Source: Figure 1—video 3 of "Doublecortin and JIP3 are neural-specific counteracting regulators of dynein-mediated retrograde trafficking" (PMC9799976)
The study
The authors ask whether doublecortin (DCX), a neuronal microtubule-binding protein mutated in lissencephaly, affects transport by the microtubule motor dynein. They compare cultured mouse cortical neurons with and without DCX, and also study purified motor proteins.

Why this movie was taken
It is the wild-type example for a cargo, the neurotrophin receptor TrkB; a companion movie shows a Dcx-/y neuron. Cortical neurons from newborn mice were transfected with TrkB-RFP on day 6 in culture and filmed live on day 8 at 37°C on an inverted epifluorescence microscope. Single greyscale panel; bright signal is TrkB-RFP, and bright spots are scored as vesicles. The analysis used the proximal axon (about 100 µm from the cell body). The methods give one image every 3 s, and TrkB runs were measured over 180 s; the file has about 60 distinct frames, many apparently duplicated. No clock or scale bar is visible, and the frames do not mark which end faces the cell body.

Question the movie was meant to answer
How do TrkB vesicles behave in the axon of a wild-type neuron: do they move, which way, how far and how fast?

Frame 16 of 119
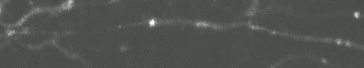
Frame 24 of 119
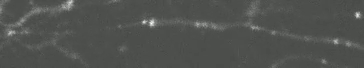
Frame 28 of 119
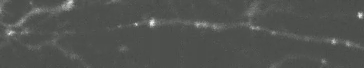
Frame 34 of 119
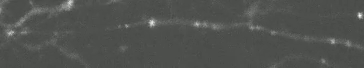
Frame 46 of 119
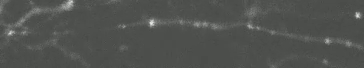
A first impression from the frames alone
Two carriers pause one after the other at nearly the same places along the axon. Seen: the far-end carrier rests or slows at several places (about frames 14-16, 21-44 and 46-51). When its former companion sets off much later, it slows or stops at nearly the same axonal positions (about frames 64-72, 74-87 and 101-118), each within about a spot width. The earlier notes used their different start times to argue for control on each vesicle. Shared stopping places would add local control by the track: a microtubule end or overlap, a change in MAP density (possibly DCX), an actin patch or a resident organelle. Inference: departure time may be set on the vesicle and stopping place by the axon. With two carriers and many pauses, chance is a serious alternative.

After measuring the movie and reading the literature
Two carriers slow nearby; too few to judge
In one mouse axon, two TrkB carriers that separate from one bright spot each slow down in roughly the same 2 µm stretch about a minute and a half apart, but with only two carriers the movie cannot tell a shared stopping place from coincidence.

The test this claim needs, many carriers crossing the same sites, cannot be run: there are two carriers in one axon. A power check shows that even if all three slow places were truly shared, my tests would reach significance in only 0-28% of cases. So the idea that the axon sets the stops is neither supported nor refuted.

What is seen: two TrkB carriers move leftwards, which Fig 1D (apparently this movie) marks as towards the cell body. I tracked both by Gaussian fitting through 60 distinct frames. The first slows at x=339, 332-333 and 327-324, and stops at 315. The second stays at 347.7 for 69 s, then slows at 337, 335 and 325. Three of its three later slow places lie within 0.3-2.1 px of one of the first carrier's; counting the 347.7 stop, three of four, because the first carrier had just run through there. Two of two carriers dwell in the 331-340 zone (51 and 42 s), but they differ in the next zone (12 and 36 s).

Why this does not settle it: one spot width either side of the first carrier's slow places covers 85-87% of the 4.3 µm both travelled, so agreement is almost guaranteed. Reordered tracks match the pause distance in 36-51% of trials and the dwell correlation in 15-20%. Given the low power, these values do not favour chance either. One measure, sliding one track along the other, puts the true alignment in the top 5%, another only in the top 25%.

The cause is untested. No resident TrkB signal marks the places; a gentle bend lies just before the slow zone. DCX, microtubule ends and organelles were not imaged. In the Dcx-/y movie, 6 of 21 hand-listed pauses have a neighbour within 2 px, against 7.3 expected, so repeat sites are not established there. The other two TrkB movies are uninformative.

One premise changes. The second carrier was not waiting at its own starting place: nothing is at 347 before the fifth frame, and the incoming spot (144 units) becomes two (82 + 52). It is one event, either fission or an unresolved pair separating.

The source paper plots both tracks but analyses run length, speed and mobile fraction, with no site analysis in the figures opened. Fixed pause sites at microtubule ends are known in worm axons, and pausing and resuming of BDNF/TrkB carriers is known. Nothing new is established here. I lean to coincidence (about 55%), with local control a serious rival (about 40%).

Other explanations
1. Local track control of some kind (microtubule end, crowding, actin, unlabelled organelle, or the bend), about 40% for at least the 331-340 slow zone. For: n=2 of 2 carriers dwell there; fixed pause sites are established in worm axons, where most vesicles pass any one site (retrograde pause probability about 0.24), so a skipped site does not refute it. Against: not shown above chance; carrier-free background at 325, 333, 339 is 87-89 grey levels, like neighbours, so no resident TrkB spot; no second marker. The test needed is many carriers per site with a microtubule-end, DCX or organelle marker; it cannot be run on this movie.
1a. Bend, as one form of rival 1, about 10%: direction turns about 15 to 5 degrees between x=348 and 335, just before the slow zone. Against: A's stop at 315 and both carriers' slowing at 325 are on nearly straight axon.
1b. DCX-dependent site, about 3%: DCX is not imaged. The Dcx-/y movie neither supports nor excludes it: pairs of nearby pauses exist (136-138, 145) but no more often than chance (6 v 7.3, p=0.77; at 4 px 6 v 12.3), from a hand list.
2. Artefact of drift, duplicates or fitting, about 5%: errors are far below the offsets of 2 px, though not below the 0.3 px match.
3. Common origin: B separates from the A spot, so the tracks may not be independent; untestable here.

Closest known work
PMC7873188 (opened, passages), nearest: C. elegans synaptic vesicle precursors pause at or traverse fixed kymograph positions identified as microtubule ends, with at least 10 traverses and 5 pauses required per site. Same idea; differs in organism, cargo, counts and its basis in earlier microtubule-end evidence (that paper not found). Left as new here: at most a two-carrier hint for TrkB in mouse cortical axons, not established.
PMC9008462 (opened, passages): BDNF-QD retrograde transport in DRG axons with runs, pauses, stationary cargo that resumes and close pairs; cites local axonal structures as a cause of NGF-endosome pauses. Same cargo family and behaviour; no repeat-site test in passages read.
PMC10645962 (opened, passages): cargo jams at cytoskeletal intersections and tandem movement, not in axons.
PMC6823667 (abstract opening only): review of axonal crowding.

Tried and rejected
First kymograph used a wrong axon path, redone in a check. Automated pause detection gave 'shared pause' p=0.009 in main at 2 px (0.03 at 4 px) and p=0.007 in the JIP3 movie at 4 px, against no excess in Dcx-/y (p=0.50, 0.76); events are largely fragments of slowly drifting resident spots and single vesicles, so I set aside both the favourable and unfavourable values. Hand list for Dcx-/y: no excess, p=0.77 at 2 px, 1.0 at 4 px; hand-picked, so weak. My earlier statement that shuffling tests favour chance was withdrawn after the power test. Looked for a third carrier through 322-347: only a faint trace from about 320 to 330 at u5-9, too weak to measure.
Side finding, 1 event: no spot at 347 before u5; joint spot (amplitude x width 144) becomes A 82 + B 52 = 135: fission, or an unresolved co-moving pair coming apart.

